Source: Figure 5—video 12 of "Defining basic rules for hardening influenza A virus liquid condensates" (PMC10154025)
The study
Influenza A virus forms inclusions in the cytosol that contain viral ribonucleoproteins (vRNPs) and the host protein Rab11a. The authors change temperature, the amount of vRNPs or Rab11a, or the interactions between vRNPs, and measure the physical properties of the inclusions.

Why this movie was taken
It belongs to a fluorescence loss after photoactivation (FLAPh) experiment in human A549 cells overexpressing Rab11a, infected with PR8 virus and treated with the vehicle DMSO; such cells were imaged live at 12-16 h after infection. This is the merged view: green is GFP-Rab11a; red is photoactivatable paCherry-NP, a stand-in for vRNPs, which becomes fluorescent where a 405 nm laser hits a chosen region. The region is not outlined, and the moment of activation is not stated for this file. Single panel; the printed clock (read as h:min:s) runs from 0 to 1 min 58 s; stated acquisition 1 s per frame. No scale bar.

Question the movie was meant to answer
After activation in one region, what happens over time to the red signal there and elsewhere in the cell, relative to the green inclusions?

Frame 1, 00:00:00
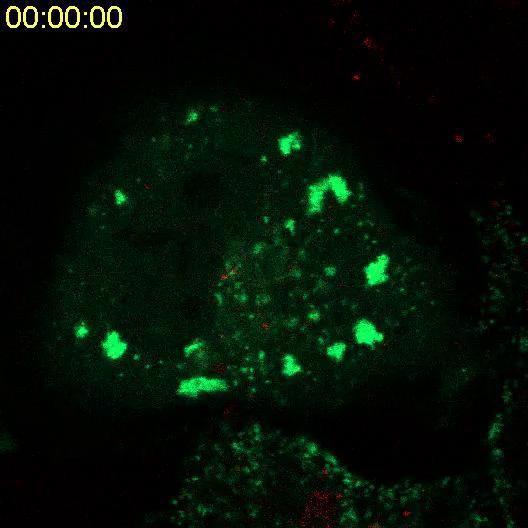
The central A549 cell has gathered much of its GFP-Rab11a into a dozen or so large, irregular inclusions, many toward its periphery, with smaller puncta between them. A broad area almost free of puncta is probably the nucleus. Neighbouring cells carry only fine, scattered puncta, closer to ordinary recycling endosomes, so they may be uninfected or at an earlier stage, though nothing here marks infection directly.

From other work, influenza vRNPs, each a genome segment coated with NP and bound to the polymerase, leave the nucleus and bind Rab11a on recycling-endosome membranes. The vRNP-laden vesicles cluster into membraneless inclusions that behave like liquid condensates and are thought to bring the eight segments together for assembly. Liquid inclusions should exchange material; hardened ones should hold it.

The experiment will switch on paCherry-NP in one region and follow where it goes. If vRNPs are mobile, signal should fade there and appear in inclusions elsewhere; DMSO provides the baseline.

The inclusions still show almost no paCherry signal, so activation has apparently not happened yet. That darkness does not mean vRNPs are absent, because unactivated paCherry-NP is invisible. The few faint specks, some outside this cell, are probably background or stray activation.

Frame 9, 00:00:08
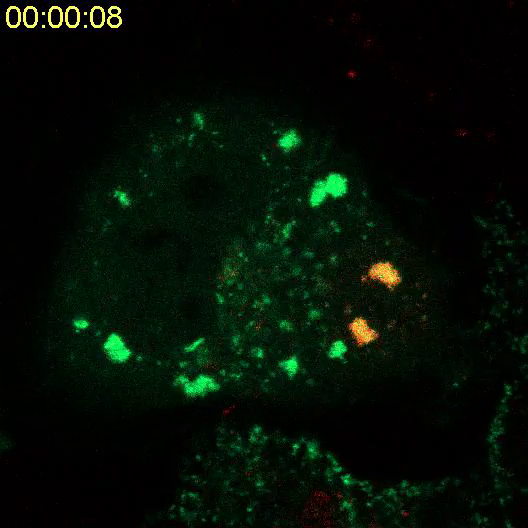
Two large inclusions near one edge of the cell now carry paCherry-NP on top of GFP-Rab11a. They were still dark at 6 s and lit together by 8 s, so this is the 405 nm pulse revealing NP already there, not vRNPs arriving. It confirms that the earlier darkness hid vRNP-associated protein. Faint paCherry also marks small puncta around them, which are probably single vesicles or small clusters carrying vRNPs within the activated area.

GFP-Rab11a drops by more than a quarter in these two inclusions at the same moment, but not in the smaller one beside them or the distant ones. So sudden and local a change is probably optical, GFP bleached by the pulse or passing its energy to the newly activated paCherry, rather than Rab11a leaving. It also marks these inclusions' own Rab11a: inflow of unexposed vesicles should brighten it again.

The smaller neighbour and all the distant inclusions remain essentially unlabelled. They can now serve as acceptors: paCherry gained there later would suggest vRNPs have moved between inclusions.

Meanwhile an arched inclusion draws in to a compact, two-lobed body within seconds, and the elongated one at the opposite edge becomes ragged. Such pliability fits a liquid-like assembly of vesicles, although movement through the focal plane or pulling along the cytoskeleton could contribute.

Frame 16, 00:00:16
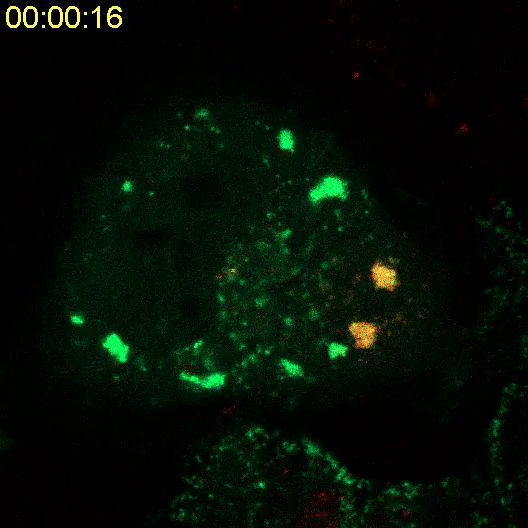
The two activated inclusions are holding most of their paCherry-NP while continually remodelling. Over these 8 s the upper one rounds up from a bent shape and the lower one broadens, with NP and Rab11a still overlapping throughout both. This suggests that the vRNPs and their vesicles rearrange as one body. NP in the lower one has fallen by roughly a tenth, which bleaching alone could explain.

The neighbour, very close to the lower donor, has picked up only a trace of paCherry, about twice its level before the pulse. Stray light from the donor could supply that, so proximity alone has not yet produced convincing transfer. Faint labelled puncta still shift around the pair; they could be carriers, but none can be followed into an acceptor.

Elsewhere, the two-lobed inclusion fills in its waist, as a liquid-like assembly relaxing would. The ragged one instead becomes a thin, curved band, while the nearby rod breaks into puncta. It may be bending around an unlabelled organelle or being pulled by the cytoskeleton, so surface tension alone probably does not set these shapes.

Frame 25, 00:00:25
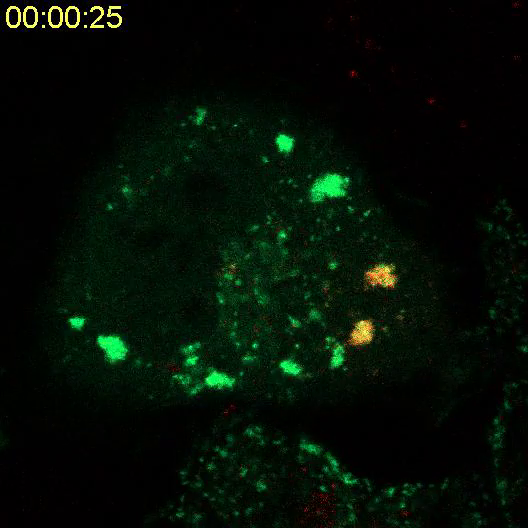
The inclusions keep reshaping within seconds, but paCherry-NP still stays largely with the two donors. The lower donor throws out lobes and then draws in to a compact body with a short tail, while the upper one flattens and roughens. Both look somewhat more Rab11a-rich in places because NP has dimmed; their own Rab11a signal has not recovered from its drop at the pulse, so a large inflow of unexposed vesicles is unlikely. NP leaving or bleaching is more likely, and movement between the two channel scans could sharpen the uneven look.

The neighbour stretches from a compact body into an elongated one with small puncta at its end. As it does, a faint NP signal creeps up on it, to roughly a tenth of the donor's by about 24 s. This is the first hint of transfer, still hard to separate from stray light or overlapping puncta.

The thin curved band breaks up: one end gathers into a compact body within about 3 s and the other becomes a loose cluster of puncta. This looks like fission under cytoskeletal pulling followed by relaxation, though part may have left focus. Such rapid splitting and rounding favours weakly held vesicles over a rigid aggregate.

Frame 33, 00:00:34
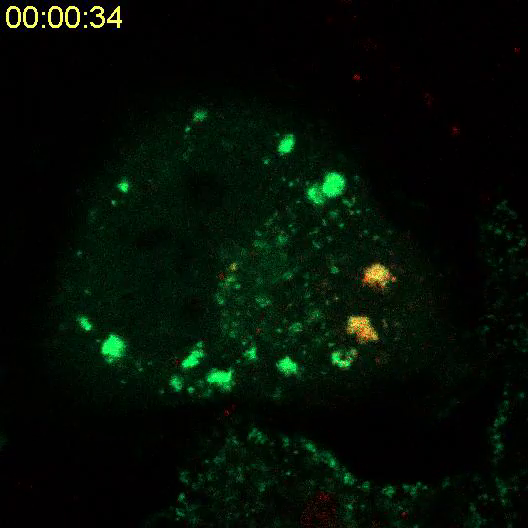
The inclusion next to the lower donor now receives labelled vRNPs. An NP-bearing punctum sits in the gap between the two at about 27 s and lies against or within the neighbour by 29 s; more puncta form a broken bridge from 30 s. The neighbour's NP rises to about a fifth of the donor's and stays near that level to 34 s. Vesicles carrying activated NP have most probably docked and joined, though one lying above or below it cannot be excluded. The neighbour meanwhile compacts by 29 s, then opens into an incomplete ring at 34 s, perhaps vesicles wrapped around an unlabelled organelle. No distant inclusion gains clear paCherry.

Both donors keep most of their NP: the upper one extends a short tail and draws it back, while the lower one grows lobes. Any export is therefore slow compared with their reshaping.

Coalescence and splitting run side by side. The loose puncta along the lower edge gather into an elongated body, while the large two-lobed inclusion pinches within about 4 s into two touching bodies. That rounding suggests cohesive, liquid-like material, perhaps being pulled by the cytoskeleton.

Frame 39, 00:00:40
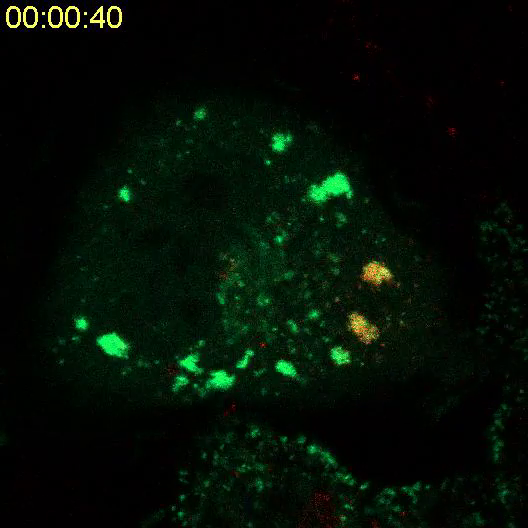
The inclusion beside the lower donor keeps its new paCherry-NP, so the material it received is not merely passing by. Its ring largely closes by 35 s, is ragged and flecked with paCherry at 38 s, then draws into a compact body with a mixed tint at 40 s. NP relative to Rab11a hardly changes through all this. The ring was short-lived, so stable wrapping around an organelle now seems less likely.

Both donors retain NP overlapping Rab11a. The upper one briefly rounds at 38 s, while the lower one loses its lobes and becomes oblong. Both are about a quarter dimmer in NP than just after the pulse, but export and bleaching cannot be separated by eye. Distant inclusions gain no clear paCherry.

The two touching bodies rejoin across a broad bridge by about 37–38 s, so the pinch was incomplete or reversible. Rapid rejoining fits cohesive, fluid vesicle clusters, with cytoskeletal forces probably stretching them out of round.

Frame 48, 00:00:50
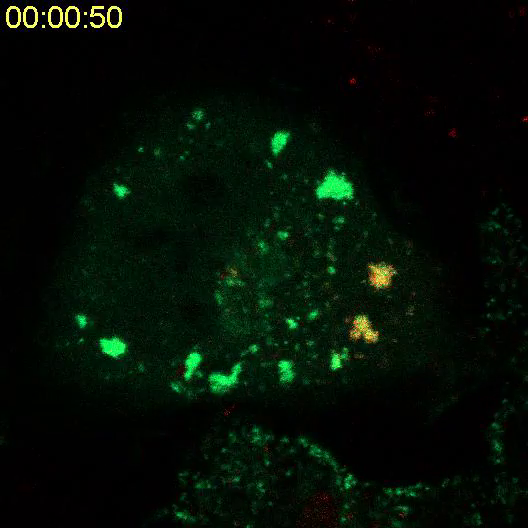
The large inclusions keep relaxing and splitting within seconds, but paCherry-NP still stays mostly in the two donors. The two-lobed inclusion loses its bridge and draws into one compact body by about 48 s, completing the rejoining seen earlier, as a cohesive fluid cluster would. The lower donor almost pinches off a lobe at 48 s, yet the pieces touch again at 50 s. Both pieces carry NP and Rab11a, so vRNPs probably move with their vesicles as one material. The upper donor becomes more compact.

NP relative to Rab11a changes little in the donors over these 10 s, so release, if any, is slow.

The neighbour keeps its NP. It peaks at around 43–47 s, at about a quarter of the donor's, and dips by roughly a quarter as the inclusion narrows and fragments at 50 s, still several times its level before the pulse. Fragments leaving the focal plane could cause that dip, so it does not weaken the case for lasting transfer. The largest inclusion, about 8 µm from the upper donor, now carries a trace more NP than before the pulse, too little to see by eye.

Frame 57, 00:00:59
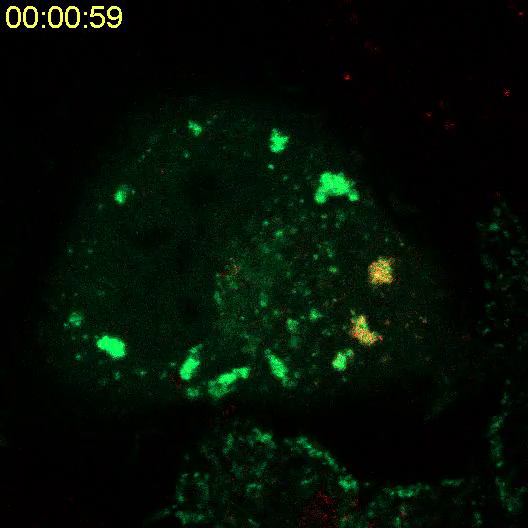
The lower donor heals its near-split almost at once. Its lobes rejoin into a triangular body by 51 s, and paCherry-NP and Rab11a stay together throughout, so the pieces probably never lost cohesion. By 59 s it has drawn out again into a bent body with a short tail, while the upper donor stays compact. Both keep most of their NP about 50 s after activation, so any net loss remains slow compared with this remodelling.

The neighbour regathers its fragments by 55–56 s, and its NP returns to about a quarter of the donor's. Material that splits, regathers and stays labelled has probably been incorporated rather than lying above or below it. The largest inclusion still carries only a trace of NP above its level before the pulse, and an inclusion on the far side of the nucleus carries no more than before.

Unlabelled inclusions are being stretched as well: the largest extends two blunt lobes from 56 s, and two near the lower edge become elongated, in different directions. Such uneven stretching suggests local pulling, probably by motors or cytoskeleton, on soft vesicle clusters rather than whole-cell drift.

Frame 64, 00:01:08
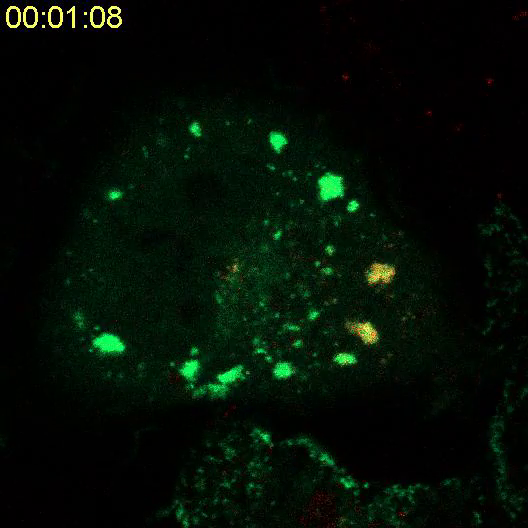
The soft inclusions recoil once stretched, and one sheds a fragment. The largest inclusion outside the activated pair still has one blunt lobe at 64 s but has drawn it in by about 66 s, while the other lobe separates as a small satellite from about 64 s and is still apart at 68 s. The main body meanwhile becomes compact. A spindle-shaped inclusion near the lower edge also shortens to a nearly round body within about 5 s. Recoil this fast suggests cohesive vesicle clusters relaxing after a pull eases, with fission where the pull outlasts cohesion, though a thin connection out of focus could still join the satellite.

The neighbour of the lower donor keeps a steady NP signal while stretching and redrawing, about a quarter to a third of the donor's, so its gain is modest but lasting. The largest inclusion's NP has crept up to nearly twice its level before the pulse, a gain too faint to see directly that suggests vRNPs travel beyond the nearest neighbour.

Both donors still hold most of their NP a minute after activation. The upper one notches, rounds and becomes two-lobed; the lower one gathers into a compact body with a dim, NP-bearing tail.

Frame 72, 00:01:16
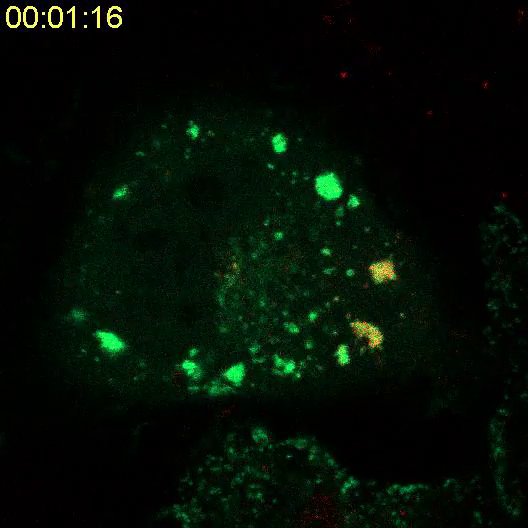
The lower donor shifts material into its tail and then nearly divides, without losing its paCherry-NP. The dim tail swells into a second lobe by 71–72 s and is joined to the main body only by a narrow neck at 74 s. By 76 s both parts lie in one continuous, bent body. Because NP and Rab11a fill both lobes, vRNPs and vesicles probably flow together, with a pull drawing them out and cohesion closing the neck. The upper donor gathers its two lobes into a compact body, also keeping its NP. A small, round, almost NP-free Rab11a punctum comes to lie beside it from about 72 s.

The neighbour of the lower donor loosens at 71 s, then regathers and lengthens in a new direction without losing the NP it gained, so that NP moves with its material. The largest inclusion keeps about twice its NP level before the pulse, still very faint, while the inclusion beyond the nucleus shows no gain.

The largest inclusion rounds up while its satellite stays apart, which favours true fission. A compact inclusion near the lower edge instead loosens into a cluster of puncta, so cohesion does not always win over such short times.

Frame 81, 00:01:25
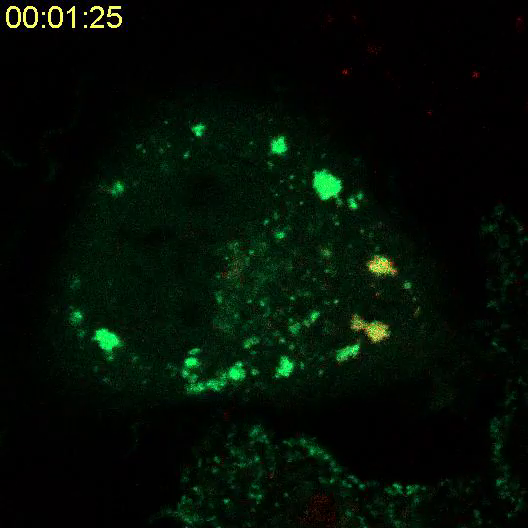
The lower donor is stretched between two lobes without clearly losing either. A second lobe forms by 77 s, the pair looks barely joined at 81 s, and a bridge is visible again at 82 s. By 85 s one lobe is larger and the other is a small knob on a thin neck, so vesicles have probably flowed through the bridge, though focus could alter the apparent sizes. Both lobes carry paCherry-NP and Rab11a, as expected if vRNPs move with their vesicles.

The upper donor meets the round, almost NP-free punctum that has lain beside it: they touch at 82 s, and by 84 s the punctum is no longer separate. It may have fused, but a similar punctum appears on the donor's other side at 85 s, so it may only have passed above or below. At 82 s the donor also puts out a thin, faintly NP-bearing arc that is gone by 84 s.

The neighbour breaks into a ragged chain at 81 s, then gathers into a rod reaching toward the lower donor, keeping its share of NP throughout. The largest inclusion's slight NP gain also holds.

The loosened cluster near the lower edge regathers by about 79 s, so its cohesion was overcome only briefly. By contrast, the largest inclusion's satellite stretches and fragments instead of rejoining, further supporting fission.

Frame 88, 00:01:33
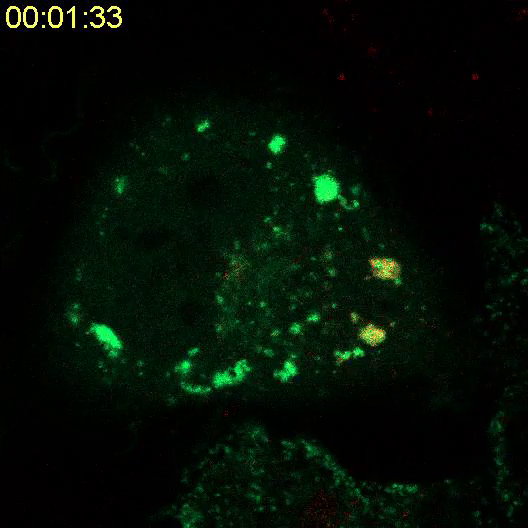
The lower donor may now be releasing vRNP-bearing material directly. Its knob reconnects as a tail at 90 s, then most of it draws into the main body by 92 s, leaving a small, dim punctum with both paCherry-NP and Rab11a, still apart at 93 s. This looks like a vesicle cluster breaking off as the tail recoils, though a bridge could be out of focus. The body's NP changes little, so such losses are small.

The upper donor may be gaining vesicles: a round, almost NP-free Rab11a punctum that has lain near it since about 85 s closes in and touches its edge by 93 s, without visible merging.

The neighbour splits at 87 s, rejoins briefly at 89 s and is in two again from 90 s. NP tints mainly the piece farther from the donor, so the labelled vesicles it received are not evenly mixed through it. Its NP relative to Rab11a remains several times the level before the pulse. The largest inclusion keeps its faint gain, while the inclusion beyond the nucleus has none.

The largest inclusion rounds up while its satellite fragments form a curved strand reaching almost to it, so the fission I inferred may be incomplete.

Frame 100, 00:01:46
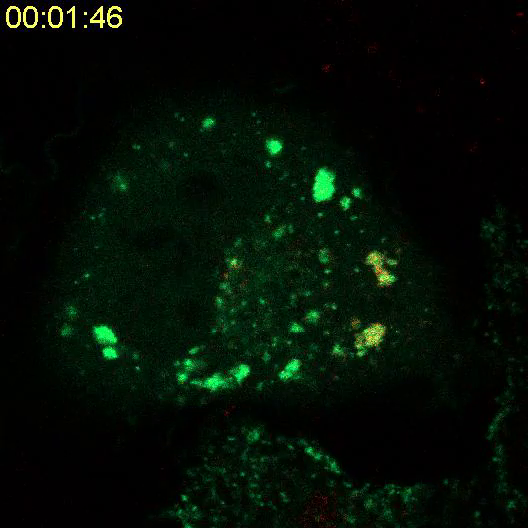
The lower donor takes back the material I thought it had shed. Its NP-bearing punctum rejoins as a side lobe by 97 s and stays attached through about 102 s, so the release was temporary; a dim speck lies apart in the same place again at 106 s.

Exchange may also run inward. Of the neighbour's two pieces, the nearer one touches the lower donor's edge at about 98 s, parts from it by 100 s, closes in again at 105 s and is no longer separate at 106 s, when the donor has a Rab11a-rich extension there. Fusion is likely, though the piece could have left focus. The punctum touching the upper donor likewise becomes a short tail at 95–97 s and is absorbed by about 98 s. Such mixing would dilute NP without any export.

The upper donor then spreads into a triangle and, between 103 and 106 s, is drawn into two NP-bearing lobes on a narrow neck, with a Rab11a-rich fragment alongside.

The largest inclusion's satellite strand gathers into separate puncta, restoring the case for fission. Its main body still carries about twice its NP level before the pulse, while the inclusion across the nucleus remains unchanged.

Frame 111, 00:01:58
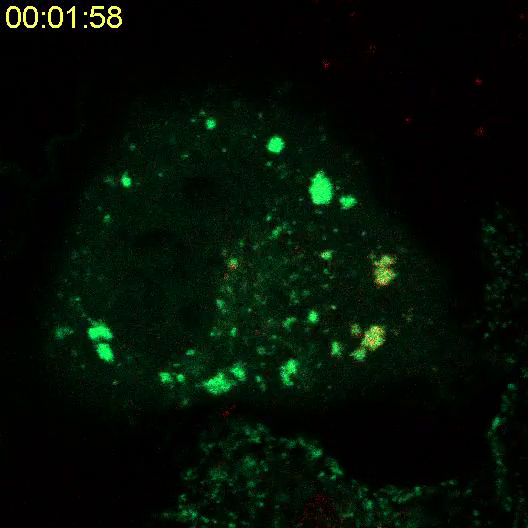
The inclusions are still fusing and deforming as the movie ends, and the two donors hold a little under half of the paCherry signal they had just after the pulse. A red-fluorescent patch in a neighbouring, unactivated cell fades to nearly 60% over the same time, so imaging may account for much of this loss and the donors may have kept most of their NP. In these DMSO-treated cells, then, a fluid shape does not mean rapid vRNP escape.

The upper donor's lobes nearly part at 108 s, rejoin into a bent body by 111–113 s, then form two touching lobes again by 118 s, NP filling both. The lower donor draws its Rab11a-rich extension in by 110 s, but a knob at the same end at 118 s has only about half the body's NP relative to Rab11a. If this is the neighbour's piece, it joined without mixing fully in 12 s. The neighbour's remaining piece is small and dim, yet its NP relative to Rab11a is as high as before, so the gain lasted.

The largest inclusion's satellite puncta coalesce by 111 s and round up by 116 s, still apart from the parent, supporting fission. The largest inclusion ends with about twice its NP level before the pulse; the one beyond the nucleus has gained none. NP specks beside the probable nucleus were there before activation, so they are not evidence of transfer.

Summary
Influenza vRNPs ride on Rab11a vesicles, which gather into liquid-like inclusions where genome segments are thought to meet. At 0 s the cell's large GFP-Rab11a inclusions showed almost no paCherry. By 8 s two of them carried it, because the 405 nm pulse had revealed NP already present; their GFP-Rab11a dimmed by more than a quarter at the same moment, probably an optical effect of activation. Afterwards, inclusions throughout the cell stretched, split and rejoined within seconds. The lower donor nearly divided at 48, 74 and 81 s, reconnecting each time with NP and Rab11a together in both parts, so vRNPs and vesicles probably move as one material. The inclusion beside it took up NP from about 27 s and kept it. The largest inclusion outside the activated pair extended lobes at 56–59 s and lost a satellite that had rounded up, still separate, by 118 s. Vesicle cohesion probably competes with cytoskeletal pulling, although focus changes could mimic some of these events.

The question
After activation, paCherry-NP stays mainly with GFP-Rab11a in the two donors and fades gradually, to about 70% by a minute and 45% at 118 s. A red-fluorescent patch in an unactivated neighbouring cell falls to about 58%, so bleaching may explain much of the fading; if that patch is a fair reference, the donors kept roughly three quarters. Transfer is better shown by what other inclusions gain. The one beside the lower donor, about 3 µm away, rises to about six times its level before the pulse from 27 s onward, reaching about a quarter to a third of the donor's NP. The largest inclusion, about 8 µm away, roughly doubles, too faintly to see by eye. One beyond the nucleus, about 20 µm away, gains nothing. Exchange is therefore real but slow, and falls off with distance. The donors' GFP-Rab11a does not recover from its drop at the pulse, which argues against large-scale replacement by unexposed vesicles. In a companion DMSO cell expressing GFP without extra Rab11a, the activated region falls further, to roughly a quarter, and small NP puncta appear well outside it. In a nucleozin-treated companion, labelled with paGFP-NP, signal stays in the activated region for two minutes. These are single cells under different labelling, so they rank exchange only loosely.

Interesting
1. The lower donor carries a knob at 118 s with about half the body's NP relative to Rab11a, after a neighbour's piece apparently joined at about 106 s. Contact may not ensure vRNP mixing within 12 s, because vesicles could be tethered or membranes in between could block it; inclusions are known to contain many single-membrane vesicles and double-membrane ones [PMC10695400]. Confidence is low to moderate. Photoactivating one partner and imaging fusions in fast 3D would test this.

2. Inclusions near each other stretch in different directions and recoil within seconds (for example at 56–68 s), suggesting local pulling rather than whole-cell drift. In earlier work nocodazole greatly reduced fusion and fission of these inclusions while latrunculin did not [PMC6456594], and such events were seen along the ER [PMC10695400], so microtubules, perhaps through the ER, are likelier than actin. Confidence is moderate about local forces and low about their source here. Imaging microtubules and ER together with the inclusions during acute nocodazole treatment would help.

3. The largest inclusion's satellite stays apart while other split pieces rejoin, so fission may limit inclusion size. Confidence is moderate, since a connection out of plane is possible. Volumetric imaging, with fission rates compared across vRNP and Rab11a levels, would test it.

